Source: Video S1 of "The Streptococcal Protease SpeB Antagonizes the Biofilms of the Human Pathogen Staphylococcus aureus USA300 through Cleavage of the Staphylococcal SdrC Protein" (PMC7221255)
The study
Streptococcus pyogenes (group A Streptococcus) secretes SpeB, a cysteine protease with broad activity. The authors ask whether SpeB affects Staphylococcus aureus strain USA300, a bacterium that can occupy similar niches on human skin, and test its growth and its biofilms with purified recombinant SpeB, a catalytically inactive mutant and streptococcal culture supernatants.

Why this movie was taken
It is the treated half of a live-imaging pair; the other movie is the vehicle control without SpeB. A USA300 biofilm was grown untreated for 24 h in an imaging dish, washed, then incubated in PBS with 100 nM active recombinant SpeB. Single panel, greyscale differential interference contrast (DIC) at ×60 on an inverted microscope; there is no fluorescent marker. One image every 10 min for 6 h (37 frames); the clock at top left runs from 0 to 360 min. Scale bar 10 µm. The file is matched to Video S1 by file order and by its frames, as its own caption says only "Supplemental file 2".

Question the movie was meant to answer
Does the appearance or arrangement of the bacteria in an established biofilm change over 6 h with SpeB, and if so, how and when?

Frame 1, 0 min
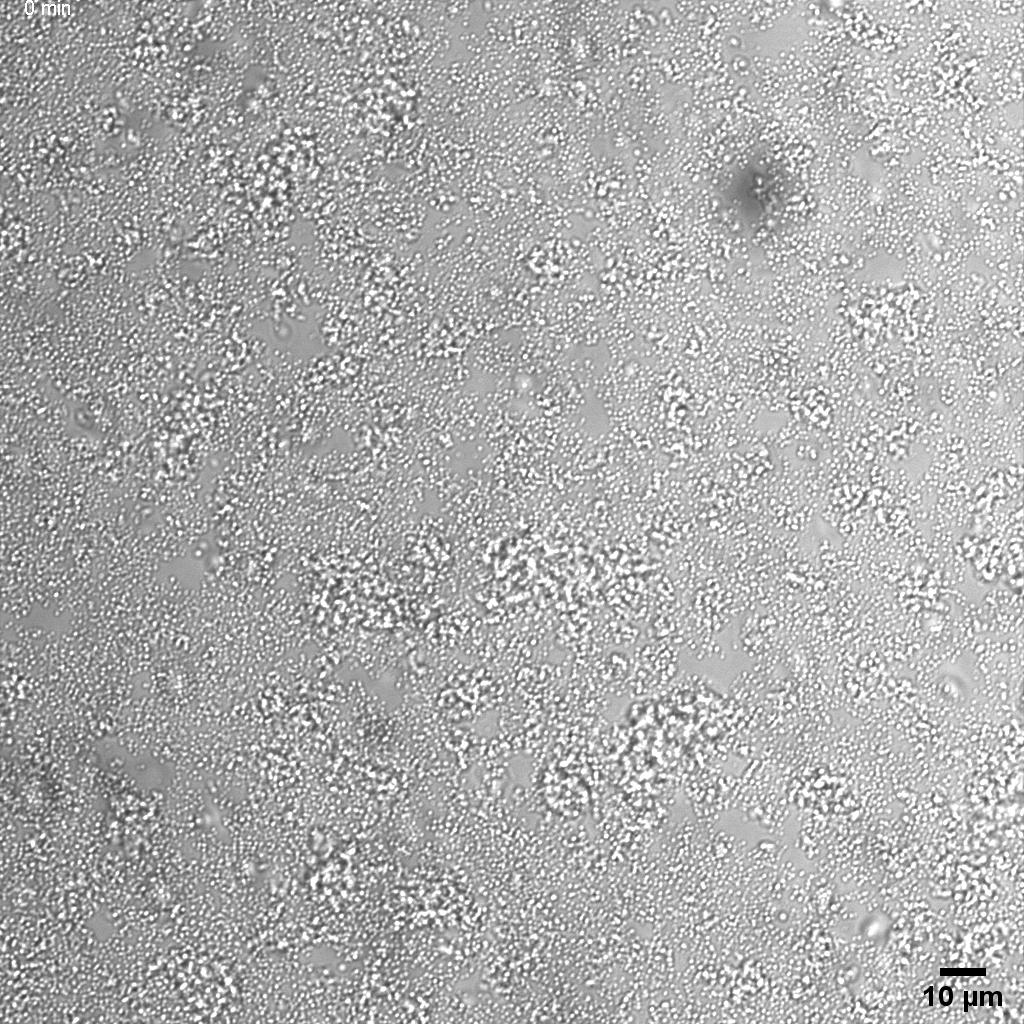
A 24-hour *Staphylococcus aureus* USA300 biofilm covers the dish as a nearly continuous lawn of cocci, each roughly 1 µm across, holding to the surface and to one another. Many lie in a thin, single-cell-like layer. Elsewhere the cells pile into clusters several to tens of micrometres wide, where overlapping cocci give stronger contrast, and small cell-free gaps expose the substrate between them. A few blurred bodies probably are cells or aggregates above the focal plane.

In other work, MRSA strains such as USA300 build biofilms that depend largely on wall-anchored adhesins, secreted proteins and extracellular DNA, more than on polysaccharide. DIC shows the cells by refractive index and leaves that matrix invisible, so its state must be inferred from how the cells are held. Staphylococci also disperse themselves by secreting their own proteases, under agr control, and nucleases.

SpeB is an outside protease that could cut the same protein links. If those links hold this community together, cells should loosen, shift or leave, with clusters affected as well as the lawn. PBS supplies no carbon source, so growth should contribute little. At this starting point the biofilm looks intact, with no sign yet of widespread detachment; one frame cannot reveal motion or viability.

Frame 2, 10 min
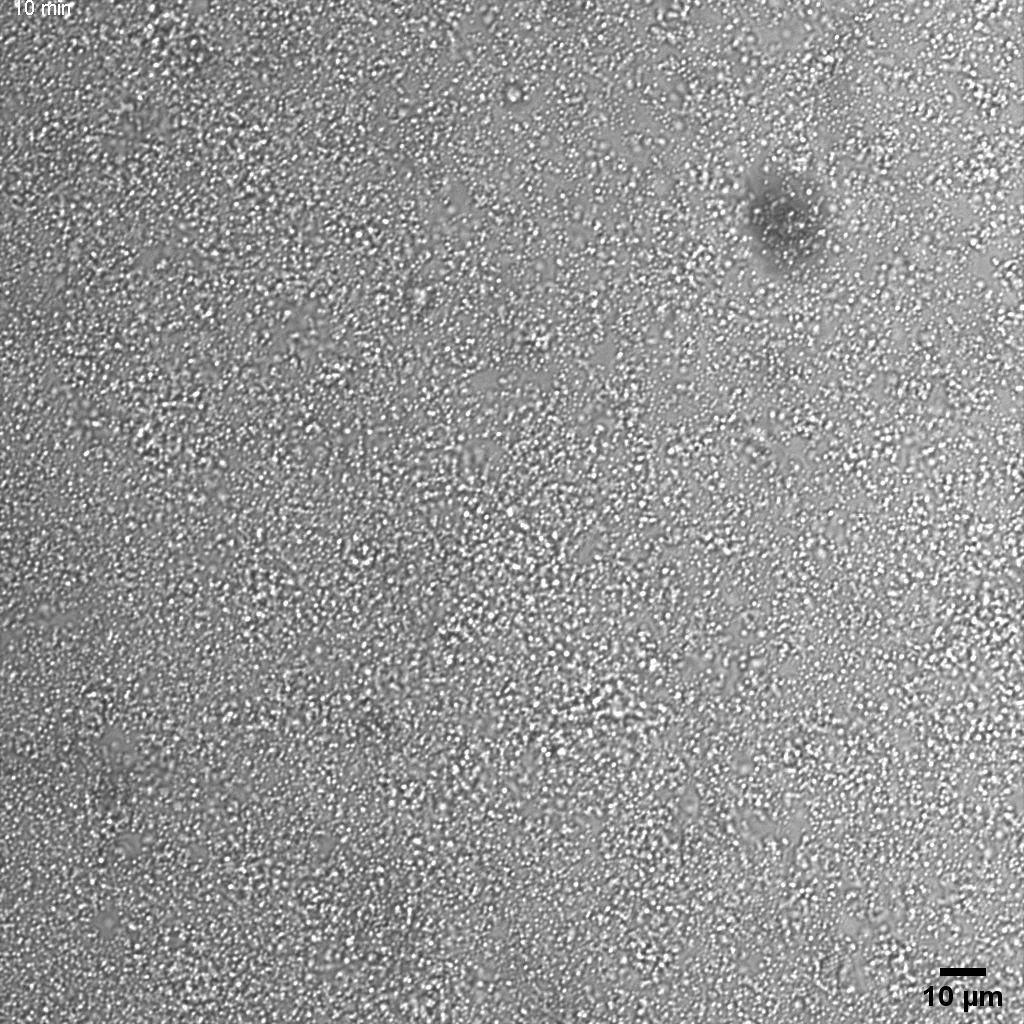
The biofilm has lost much of its clustered architecture within 10 min: the compact piles have loosened into a more even carpet of cocci, and most of the cell-free gaps are now wholly or partly occupied. Cells remain abundant, so this is redistribution rather than clear loss. Many cocci now differ in sharpness, suggesting that they sit at several heights, some perhaps lifted off the substrate. Part of the lawn has not moved: once a shift of the view of about 1.4 µm is allowed for, many surface cocci still match their starting places.

This is too fast for growth, especially in PBS. SpeB has probably begun cutting protein links between cells, and some links to the surface. *S. aureus* cannot swim, but a freed micrometre-sized coccus could drift tens of micrometres in 10 min by Brownian motion, enough to blur clusters and fill gaps.

The vehicle-treated biofilm keeps its piles over the same 10 min and more of its cells in place, so routine handling alone is a poor explanation. Each condition has only one field, however, and the control lawn started denser.

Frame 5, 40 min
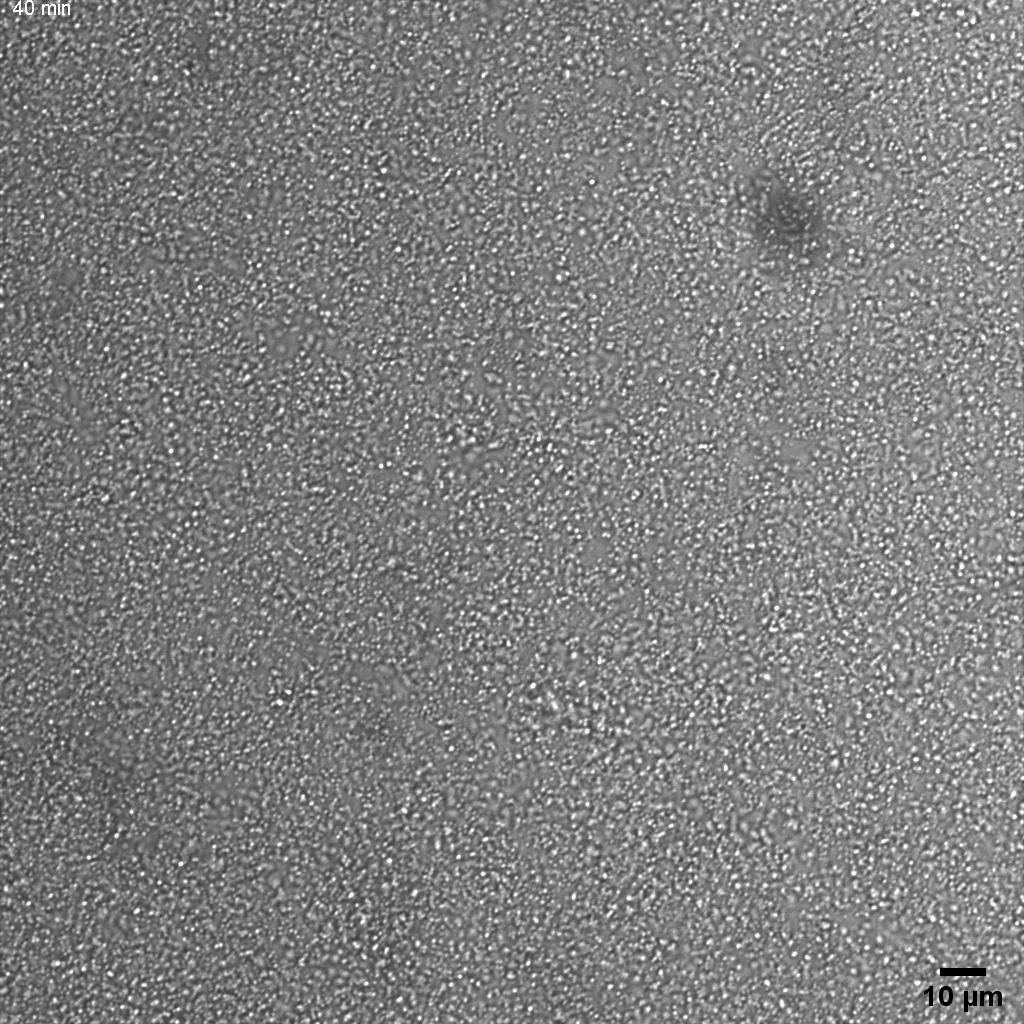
The biofilm keeps levelling out, more slowly than in the first 10 min. Cocci now form a finer, nearly uniform carpet, and most remaining gaps have filled or shrunk. The last coarse piles fade at different times: one below the centre of the field stays in place throughout but is weaker by 40 min, while others near its margins, still visible at 20 to 30 min, have largely merged into the carpet. The lasting pile suggests that some aggregates are held more firmly or are reached later by the protease.

Most cocci change neighbours between images, yet a shrinking part of the original lawn can still be matched to its 0 min places, so loosening is not complete at the surface. A focus change probably adds to the loss of matching. The field is not clearing. In still PBS, freed cocci would sink at roughly 0.05 µm/s, so they probably stay near the bottom and spread sideways.

The vehicle-treated biofilm still has distinct piles at 40 min, and far more of its cells keep their places. Continued SpeB cleavage therefore fits better than resettling after a disturbance.

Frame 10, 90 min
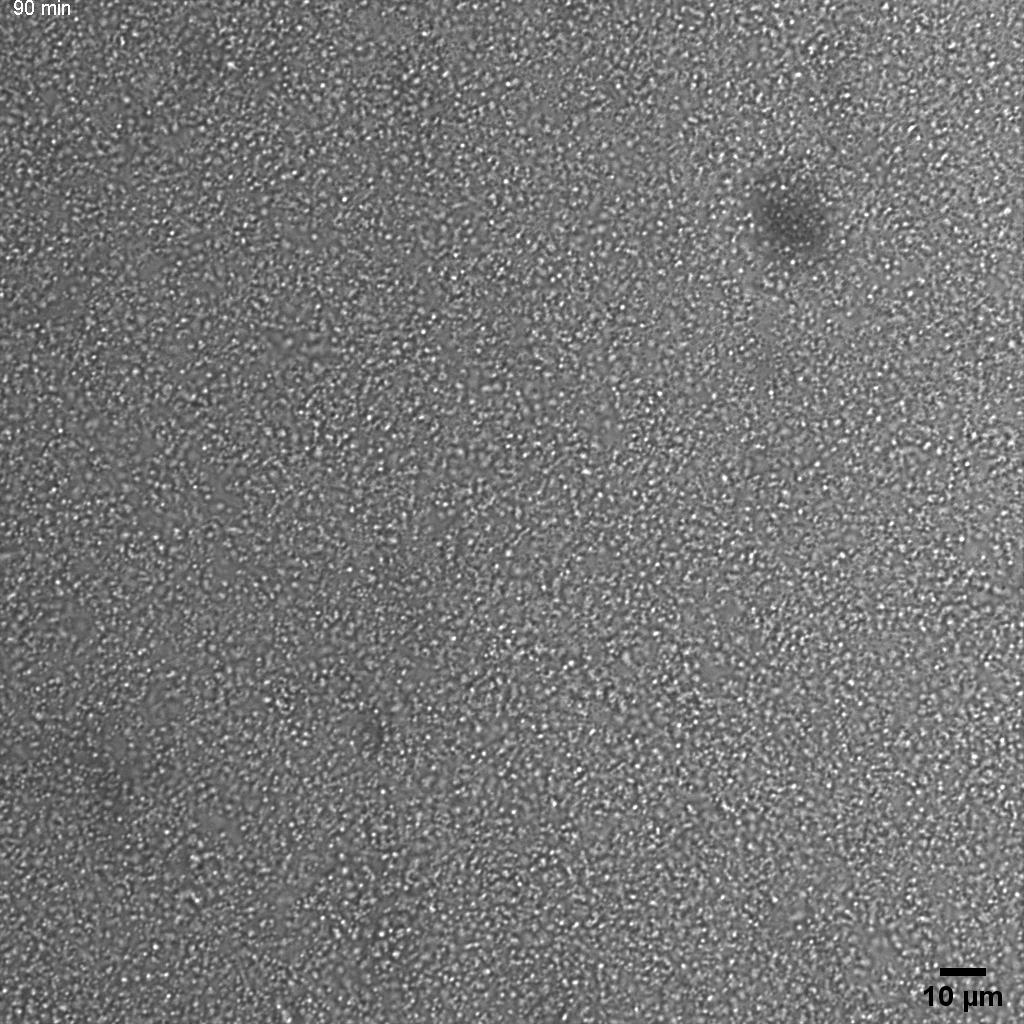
The last visible pile loosens slowly while the rest of the biofilm stays a nearly even carpet, so most of the rearrangement was over by 40 min. Below the centre of the field, the pile keeps roughly its place but changes outline between images. It is still a coarse patch at 70 min, weaker at 80 min and barely distinct from its surroundings by 90 min.

Its persistence is informative: free cocci should mix over tens of micrometres within about 10 min, so something probably still held these cells together. SpeB may have been slower to cut links deep in the pile, or extracellular DNA, which a protease cannot cut, may have helped bind it. Small focus changes could also hide some remaining thickness.

Cocci remain abundant and refractile, without obvious clearing or widespread lysis. This fits loss of cohesion more than killing, although DIC cannot report viability. Fainter coarse patches elsewhere come and go, so they are not evidence of re-aggregation.

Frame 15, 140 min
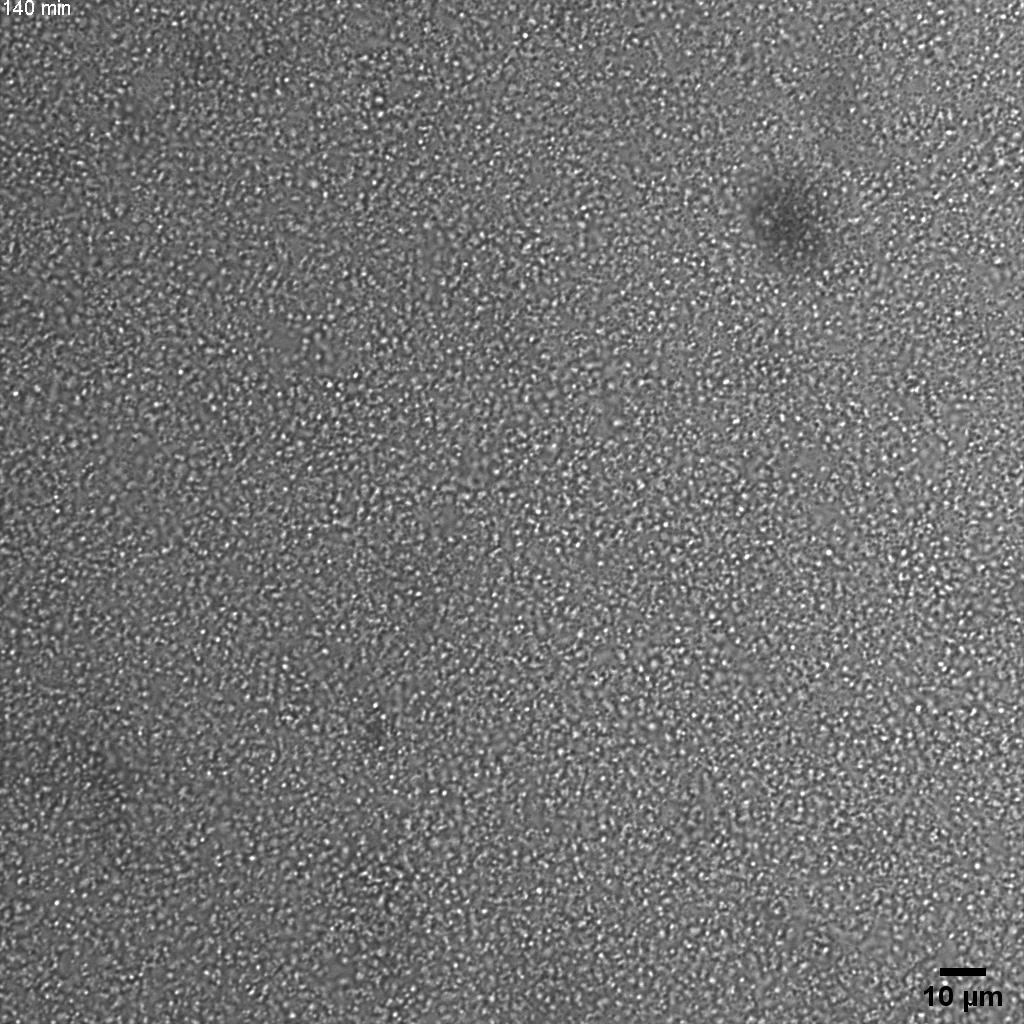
The loosened biofilm has reached a plateau: the carpet of cocci stays even and dense from 90 to 140 min, with no pile rebuilt, no lasting gap opened and no obvious fall in cell number. Slightly coarser or sparser patches come and go without growing. The small fixed dark smudges are on the optics, since the vehicle movie has them too. The large one is not shared and is probably a body outside the focal plane, with sharp cocci still showing across it.

The plateau does not mean that all cells are still. The bright cocci change neighbours between images, whereas a minority, seen as small dark dots beneath them, stay put and are probably still attached to the dish. Freed cocci of this size and density should hover within roughly 10 µm of the bottom, where sinking balances Brownian motion, so an unstirred dish would keep them in view. That probably explains loss of cohesion without clearing.

The vehicle-treated biofilm has also become more even by now, but it keeps coarse piles and a larger share of its cells in place. Simple disturbance at enzyme addition therefore fits less well than SpeB cleavage.

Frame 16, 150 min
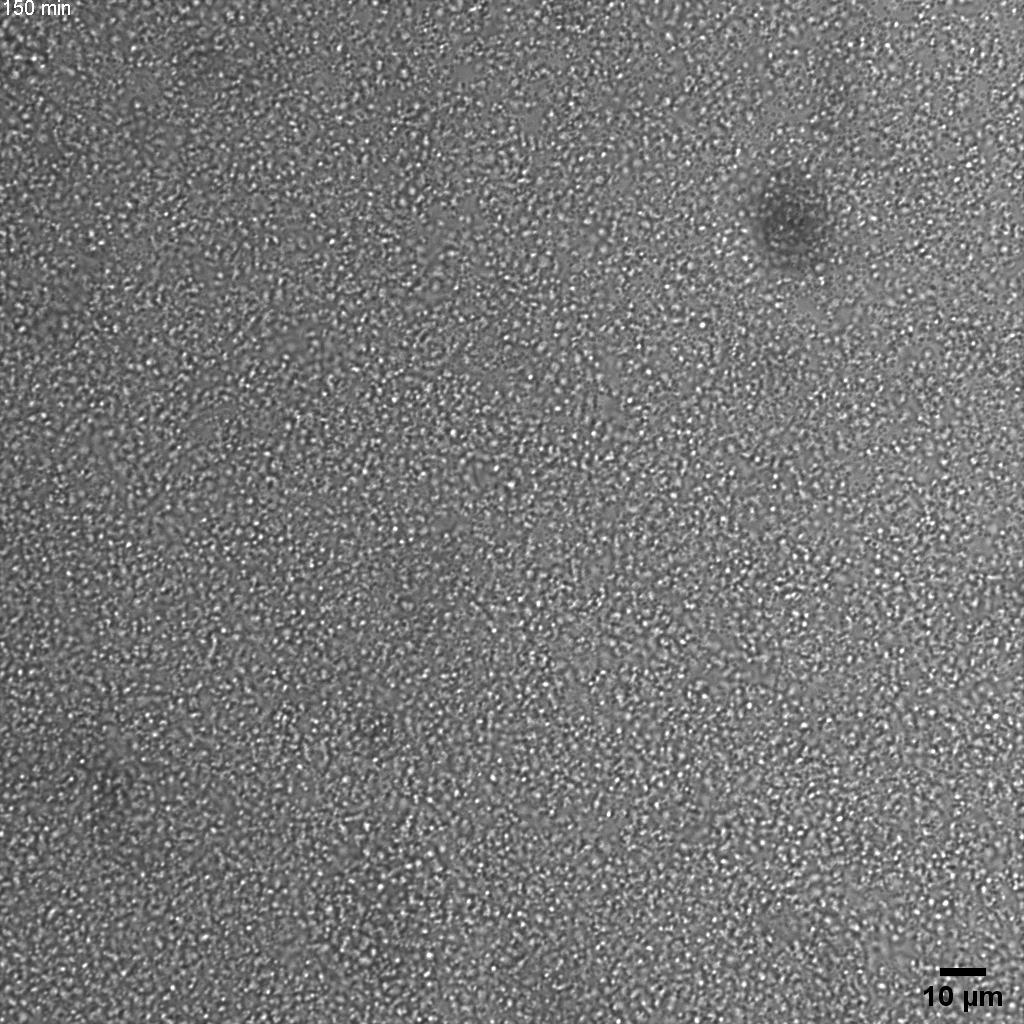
The loosened biofilm stays on its plateau, with no cluster reforming and no clear loss of cells between 140 and 150 min. The bright cocci can hardly be matched from one image to the next, so most are probably free to jostle. A minority of the tiny dark dots between and below them do keep their places, which suggests cells still fixed to the dish under a mobile layer.

In the upper right, the layer looks finer and slightly more open, with several smooth patches a few micrometres wide between the cells. Chance thinning among mobile cocci could produce these, exposing more of the dots beneath, and a small focus change could too. They count as the start of clearing only if they persist and widen. Without the matrix links that would hold an arrangement in place, such gaps in the upper layer should open and close at random.

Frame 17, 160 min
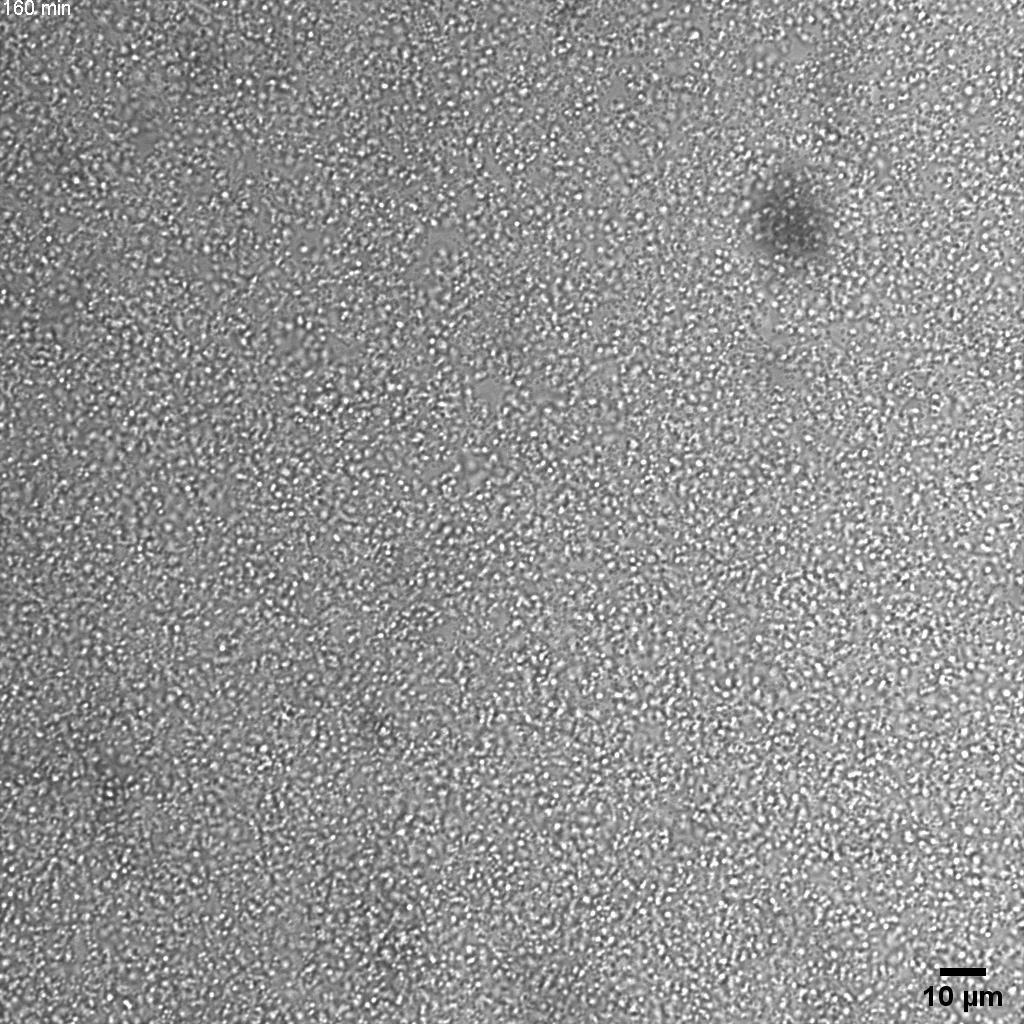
The loosened biofilm remains on its plateau: cocci stay dense across the field, no pile re-forms and no cleared area grows. The small smooth gaps noted at 150 min in the upper right have not widened in place. Similar patches a few micrometres wide now lie mostly elsewhere, including nearer the centre of the upper half. This turnover supports chance thinning among mobile cells over the start of clearing, although a small focus change could also hide or reveal such gaps.

Toward the lower right, the cocci look brighter and a little larger, but the background there brightens too, so this probably reflects illumination or focus rather than swelling, growth or a change in cell number. The upper cells again change places within 10 min, while some dots beneath them do not. Most links that once held the upper cells in clusters are therefore probably still cut, a minority of cells remain attached below, and nothing suggests that the cocci are rebuilding piles in PBS while SpeB remains present.

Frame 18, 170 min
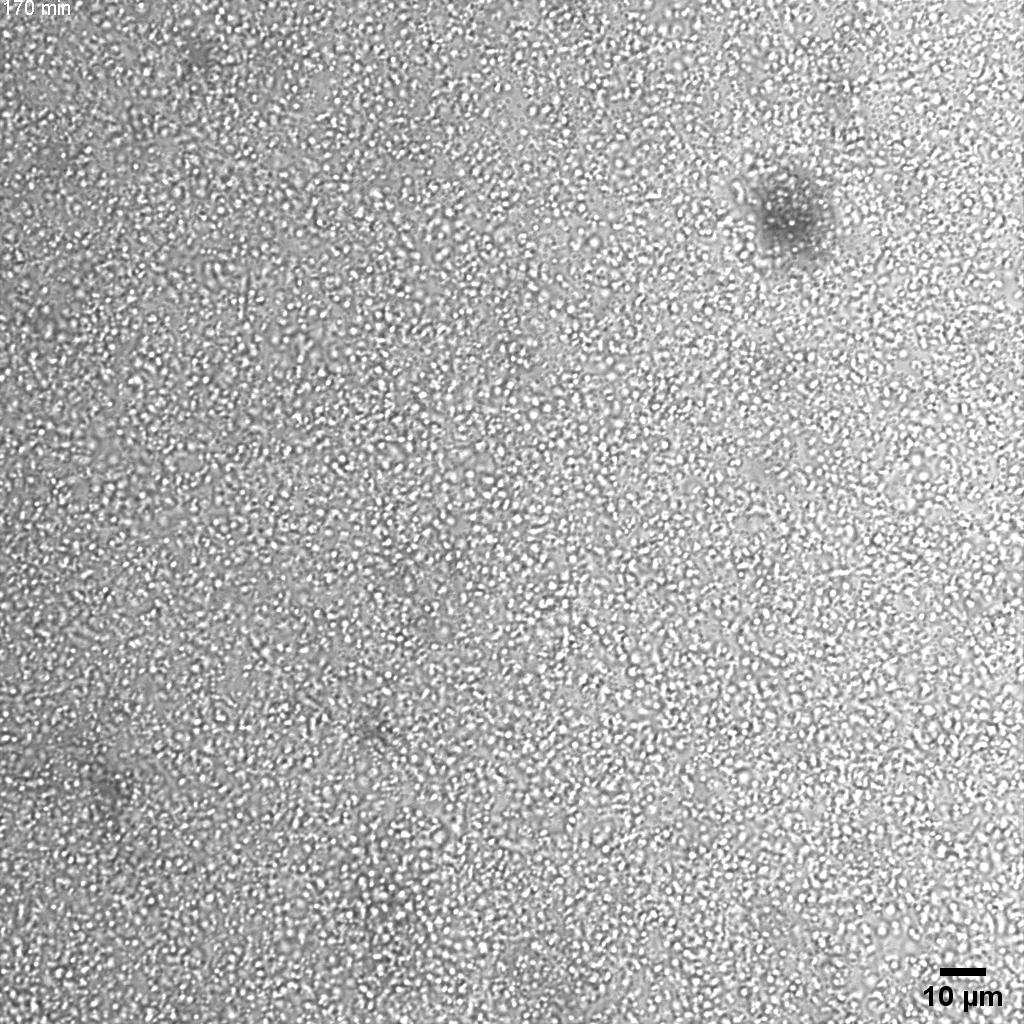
The loosened biofilm stays on its plateau from 160 to 170 min. Cocci remain dense, no pile has re-formed, and the smooth gaps seen near the centre of the upper half have filled, while other small ones now lie further right. This second turnover within 20 min again fits mobile cells opening and closing spaces at random, rather than progressive clearing.

Cocci look brighter and coarser, most of all toward the upper right, but the background brightens with them. The vehicle movie brightens at about the same time, so a change in illumination or exposure explains this better than swelling or growth, which PBS would hardly support.

The large dark body at upper right keeps its place but looks more compact, with coarse bright bodies along its left edge. Sharp cocci still show across it, so it is not clear evidence that cells are re-clustering. SpeB's visible effect remains lost cohesion with the cells still present, whereas the vehicle-treated biofilm at this time still has coarse piles.

